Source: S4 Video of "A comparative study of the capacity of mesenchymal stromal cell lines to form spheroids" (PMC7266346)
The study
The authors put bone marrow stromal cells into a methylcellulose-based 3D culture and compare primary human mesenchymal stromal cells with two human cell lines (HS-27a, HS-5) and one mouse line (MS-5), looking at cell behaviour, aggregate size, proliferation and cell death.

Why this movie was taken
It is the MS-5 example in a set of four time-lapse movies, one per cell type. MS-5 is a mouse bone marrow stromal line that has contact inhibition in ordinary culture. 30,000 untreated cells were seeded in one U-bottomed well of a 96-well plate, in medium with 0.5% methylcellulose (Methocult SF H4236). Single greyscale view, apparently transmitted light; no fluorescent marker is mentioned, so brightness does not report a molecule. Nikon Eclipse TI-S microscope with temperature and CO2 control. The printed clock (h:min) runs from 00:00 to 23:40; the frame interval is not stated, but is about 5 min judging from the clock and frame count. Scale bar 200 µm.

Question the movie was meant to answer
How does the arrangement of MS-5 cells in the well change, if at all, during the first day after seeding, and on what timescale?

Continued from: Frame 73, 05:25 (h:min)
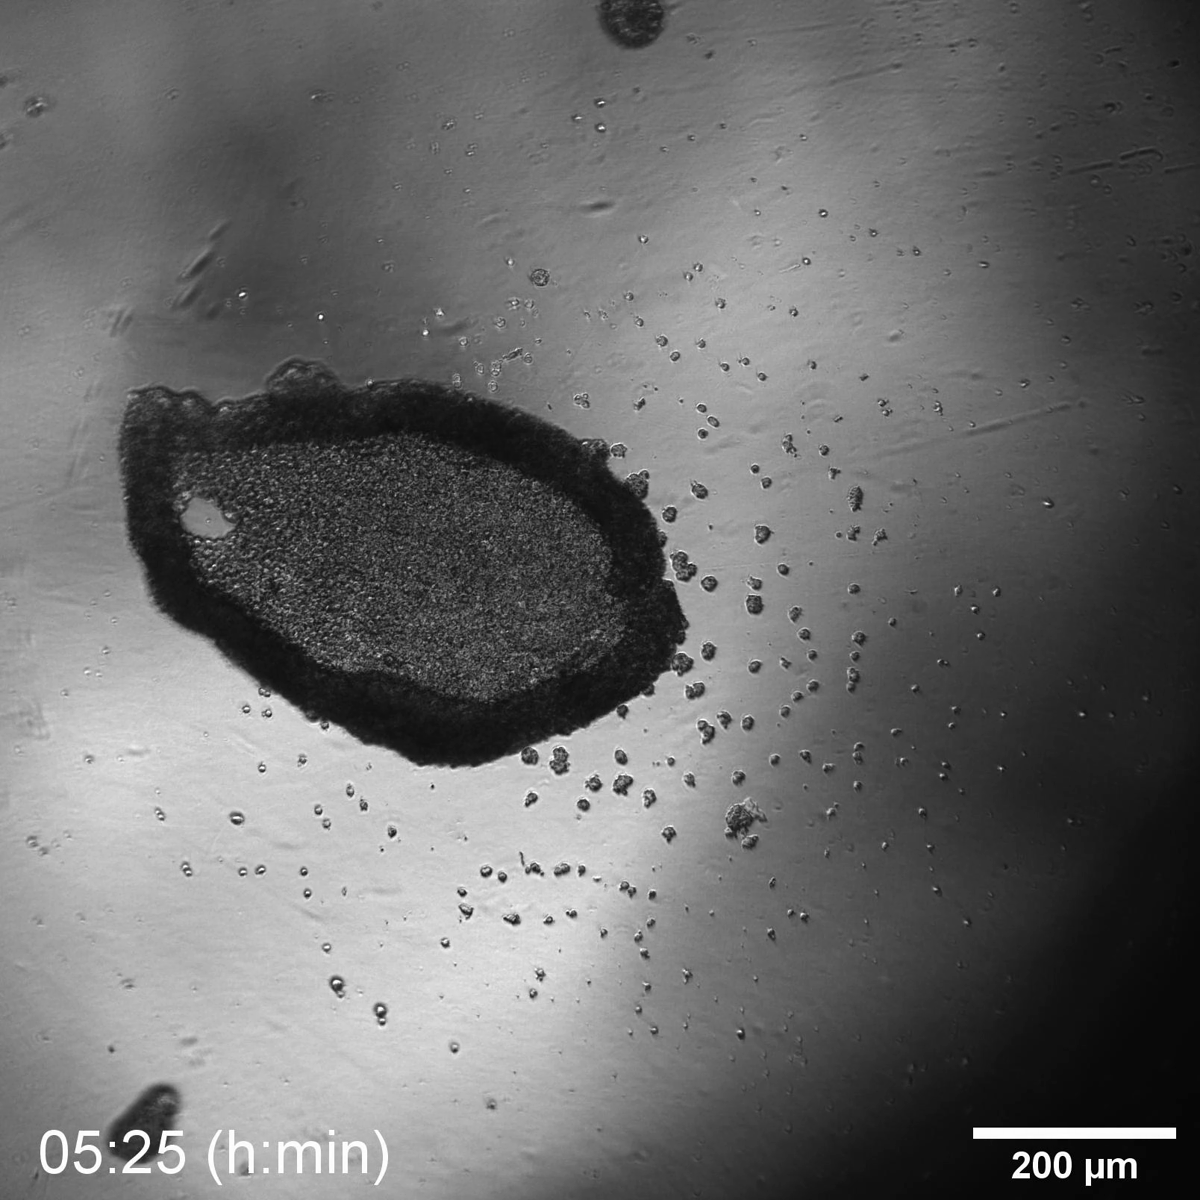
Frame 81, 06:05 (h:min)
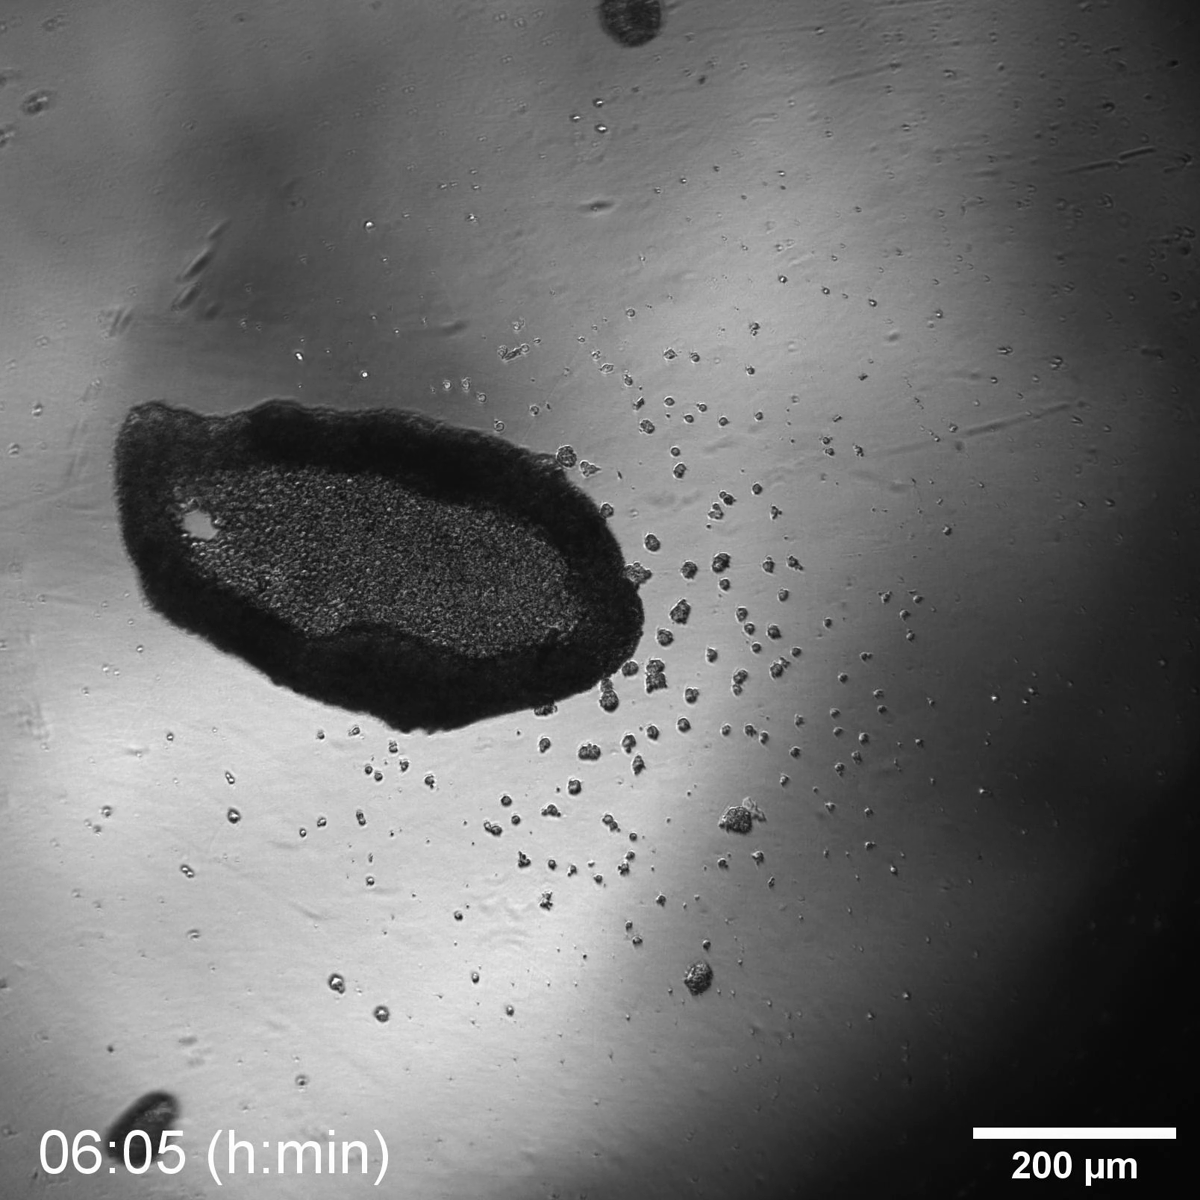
The MS-5 aggregate is turning from a rimmed sheet into a thick-walled body, as its cuff takes over more of the thin centre. Over 40 min the thin central area loses about 75 µm of height, while the outer height falls less. The lower cuff therefore thickens, from roughly 65 to 100 µm, as its inner border advances upward. Inward rolling or piling of cells, driven by actomyosin tension through their contacts, would do this; cell division is too slow.

The right edge moves in about 40 µm while the left end barely shifts: the left side may still be held, or the body may be drifting left. The left gap narrows again, and the upper knob flattens into the rim, consistent with adhesion and tension smoothing the surface.

Sliding still supplies cells. A clump from above reaches the upper-right rim, and a larger one arriving below covers about 130 µm and then 90 µm in successive 5 min steps, far too fast for crawling and slowing as the floor flattens.

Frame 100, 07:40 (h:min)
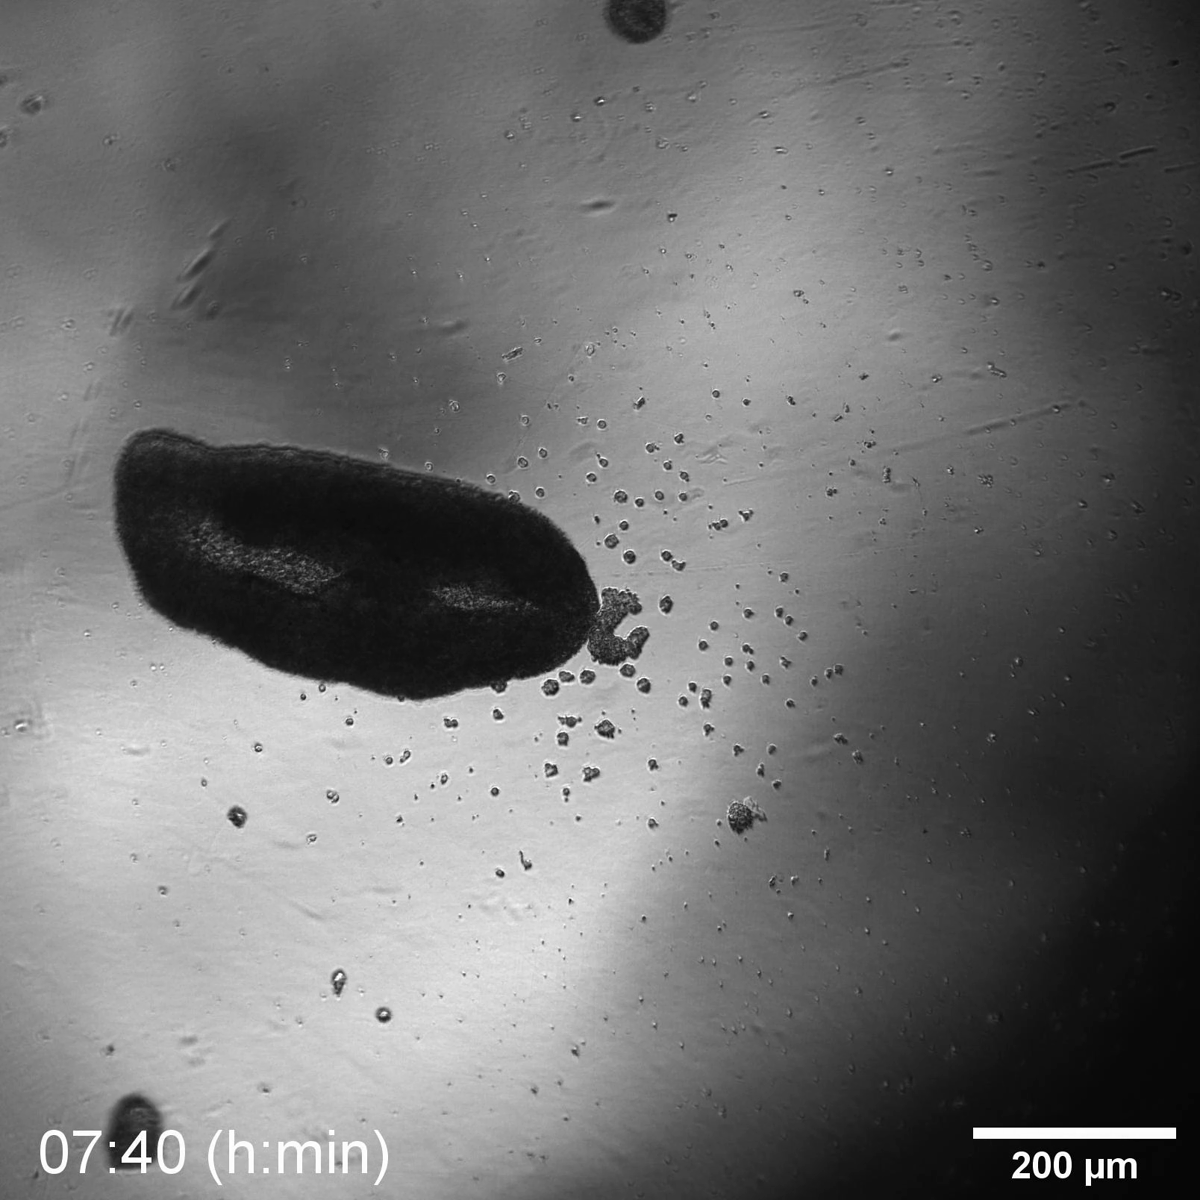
The MS-5 aggregate has all but finished converting from a rimmed sheet into a compact, elongated body. Its upper and lower cuffs advance over the thin centre and meet near the middle between 06:35 and 06:55, leaving two windows. The long-lived left gap disappears by 07:10, and both windows then narrow slowly. Actomyosin tension through cell–cell contacts probably drives this inward rolling or piling, though this view cannot show whether the lips fuse or merely overlap.

Across its short axis the body narrows from about 300 to 230 µm, mostly by 06:55, while its long axis falls only from about 540 to 507 µm, so closing the sheet makes it more elongated. Resistance from the thickened tissue would explain the slowing. The left end still barely moves, so residual attachment may be delaying rounding.

The large clump from below slows from about 14 to 3–4 µm/min as it approaches, as expected on a flattening floor. It reaches the right tip and joins other clumps in a C-shaped cluster that abuts the tip but remains distinct.

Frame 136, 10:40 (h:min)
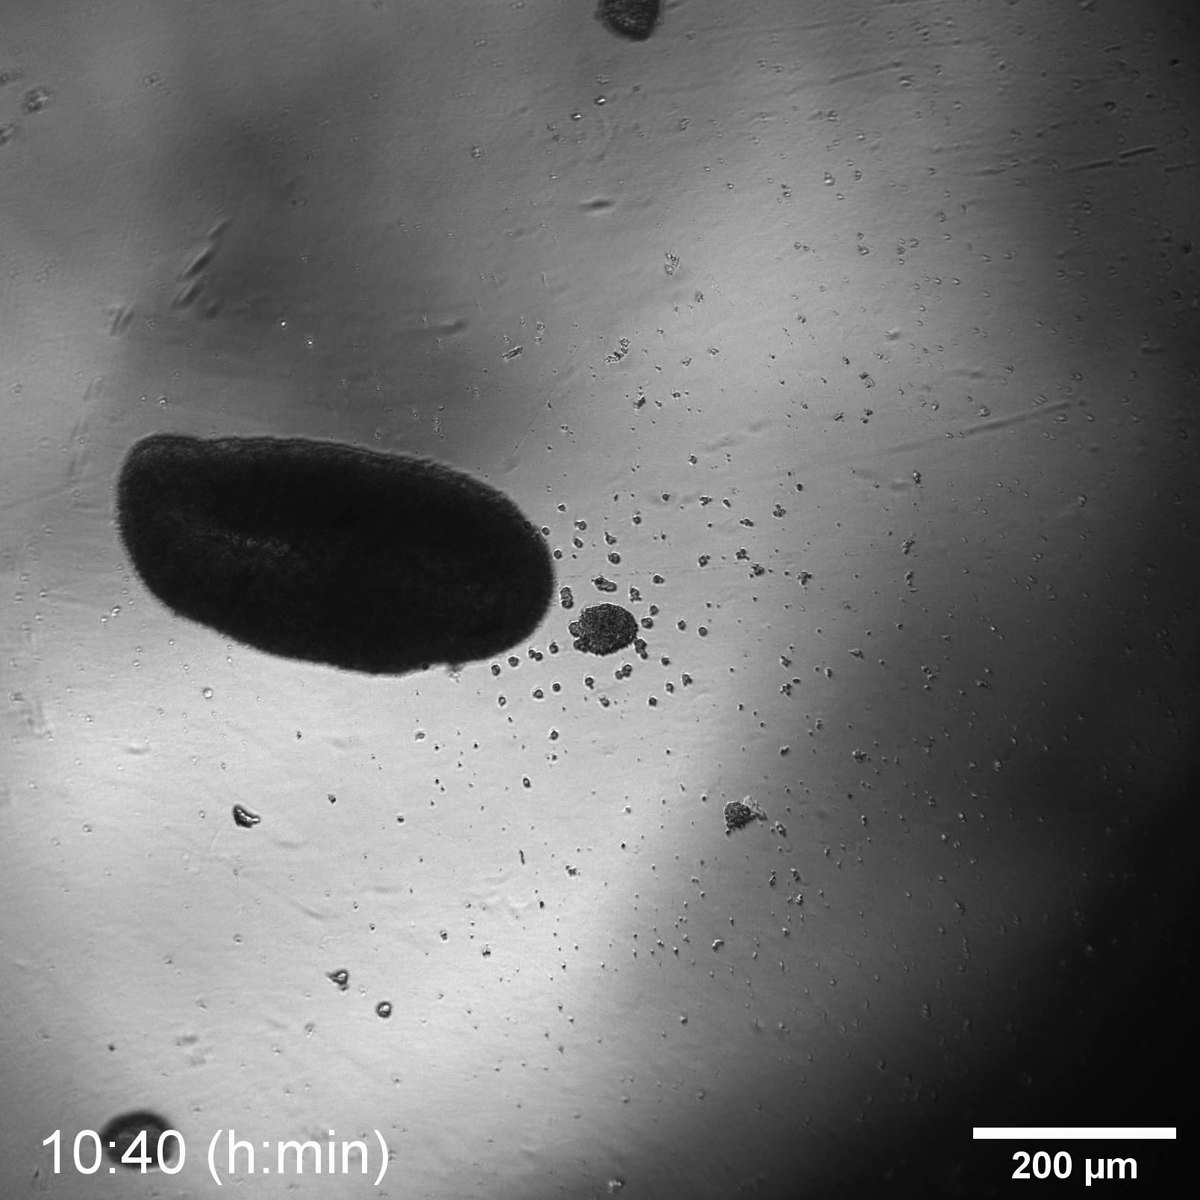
The MS-5 aggregate is now compacting slowly as a dense body, and it rounds up only by shortening. Over 3 h its long axis falls from about 507 to 454 µm while its short axis falls only from about 231 to 224 µm, so the ratio of the two drops from about 2.2 to 2.0. The right window darkens out by about 09:10 and the left one is now only a faint trace, as expected if tissue thickens over the thin centre. The right tip retracts at a fairly steady 0.2 µm/min while the left end stays put, so residual attachment there remains likely.

The C-shaped cluster closes its notch within 30 min and becomes a compact oval mini-aggregate, probably through the same adhesion and actomyosin tension; so small a body rounds sooner. Yet the mini-aggregate stays where it is while the main body withdraws, opening a gap of about 20 µm, so the two had touched without binding firmly. Free cells converge around the cluster, suggesting the well's lowest point lies there. The tip therefore contracts away from it, which gravity would not explain.

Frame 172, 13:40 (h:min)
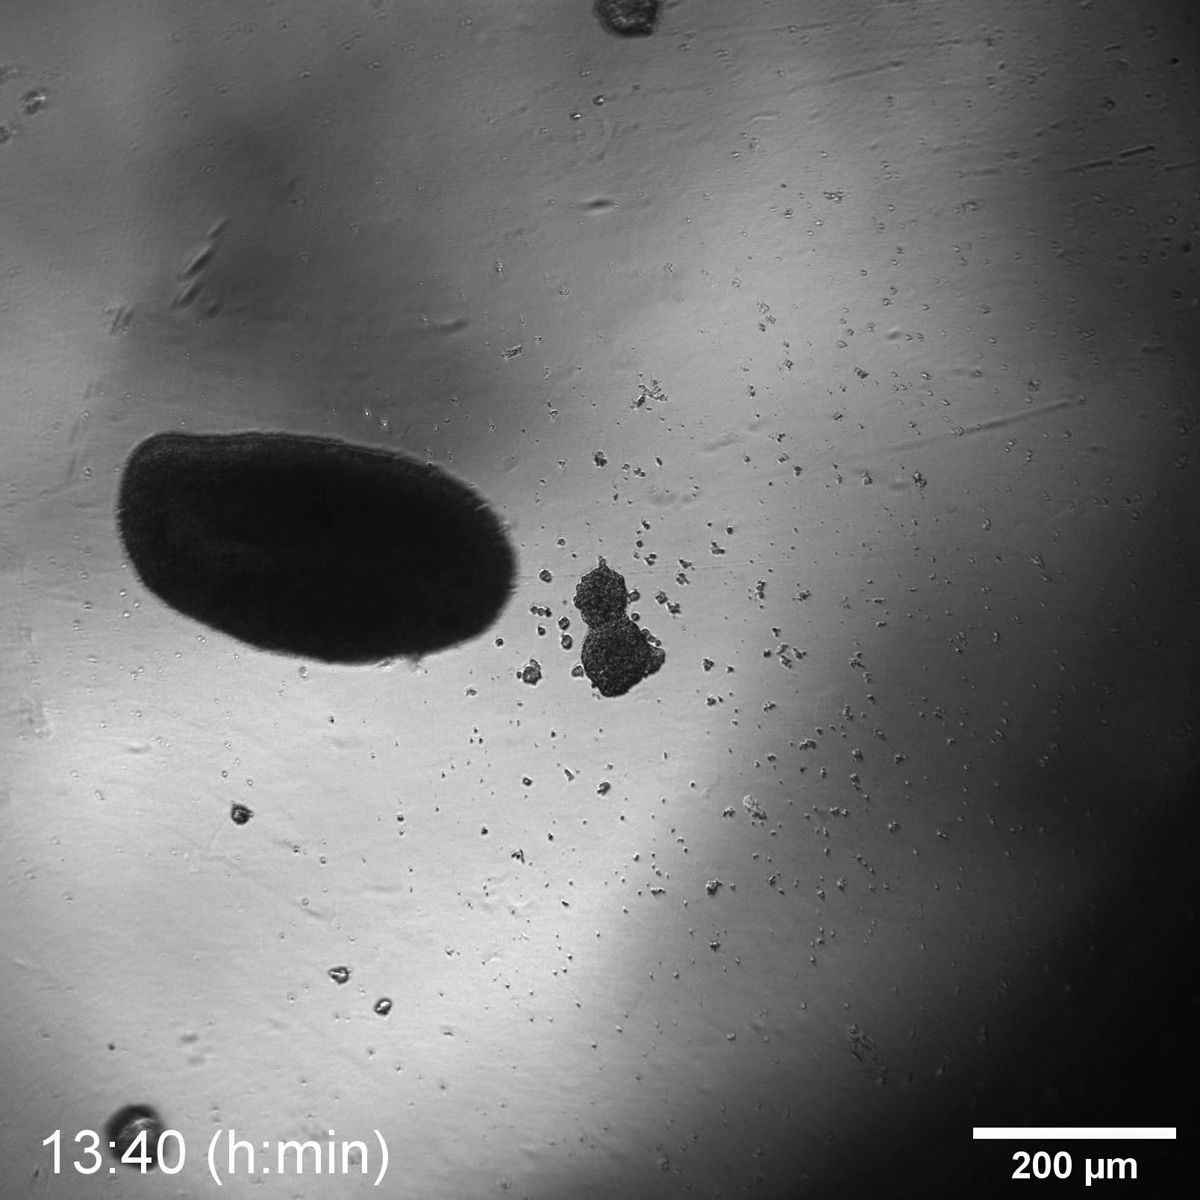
The MS-5 cells are building a second aggregate at the well's low point while the main body keeps compacting away from it. A compact, rounded clump, roughly 75 µm across, arrives fast, covering about 170 µm in 5 min up to 12:00, then slows to about 5 µm/min as the floor flattens: sliding, not crawling. At about 12:10 it meets the dark part of the stationary lower-right clump, which had already crept some 20 µm off its pale base. This small piece is then carried or nudged inward and sticks to the larger clump's flank by about 12:40, leaving the pale fragment behind. The clump docks on the resident mini-aggregate by 12:50, and the resident is displaced some 30–35 µm, probably by this push. By 13:40 the contact has broadened into a neck: spreading cadherin-type adhesion probably joins the lobes, but fusion is incomplete. Another clump passes below the main body toward the pair, supporting the low-point reading.

The main body's long axis shortens from about 454 to 411 µm at nearly constant width, so it keeps rounding slowly. The right tip retracts at about 0.2 µm/min, the left end holds, and the last window trace disappears. The gap widens to about 60 µm, so continued contraction isolates the body from these recruits.

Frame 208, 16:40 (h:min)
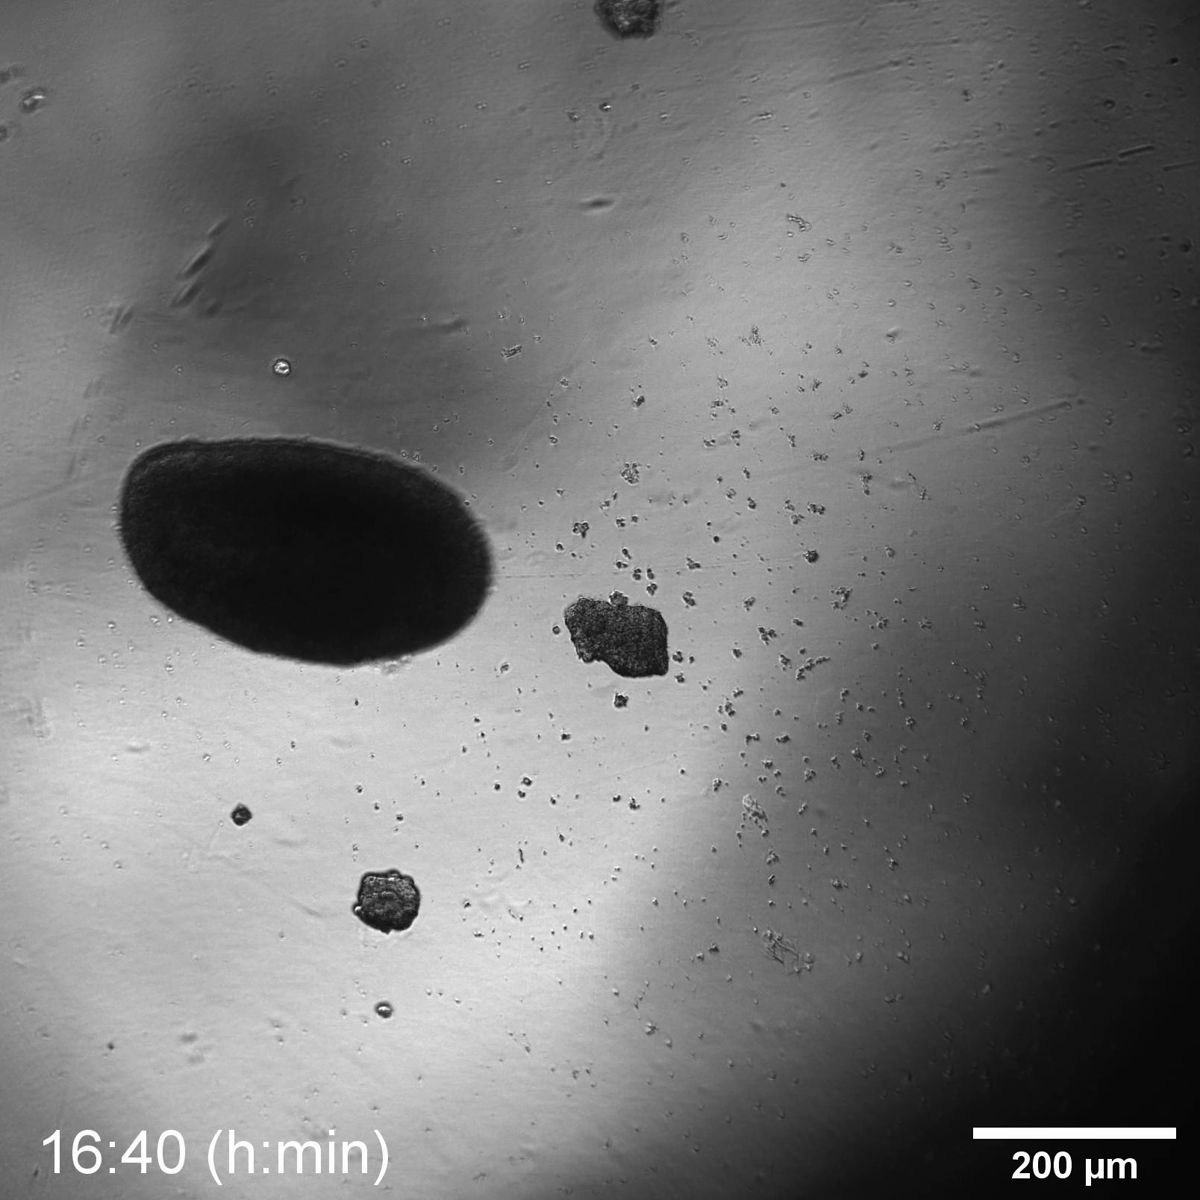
The MS-5 cells at the low point are merging their two lobes into one body, while the main aggregate compacts still more slowly. Small clumps beside the upper lobe gather on its flank by 14:40 and become part of its outline. The neck broadens, leaving only a shallow waist by 16:10 and one irregular mass, about 120 µm long, by 16:40, which has also turned about 50°, largely after 16:00. Spreading adhesion and cortical actomyosin tension probably drive the merging, as in fusing aggregates elsewhere, but rounding is incomplete.

The elongated clump that had shortened against the lower-left wall, now rounded, lets go between 15:10 and 15:20 and slides more than 200 µm in the next 5 min, far faster than cells crawl. A wall attachment giving way would explain the sudden release. It then rests against a long-stationary small clump for almost an hour, takes it up, moves about 60 µm further at 6–7 µm/min and stops again by 16:40, short of the low point.

The main body's long axis shortens from about 411 to 382 µm with little narrowing. Its right tip retracts at only 0.13 µm/min, consistent with rising tissue resistance. The left end holds, and the gap widens to about 75 µm.

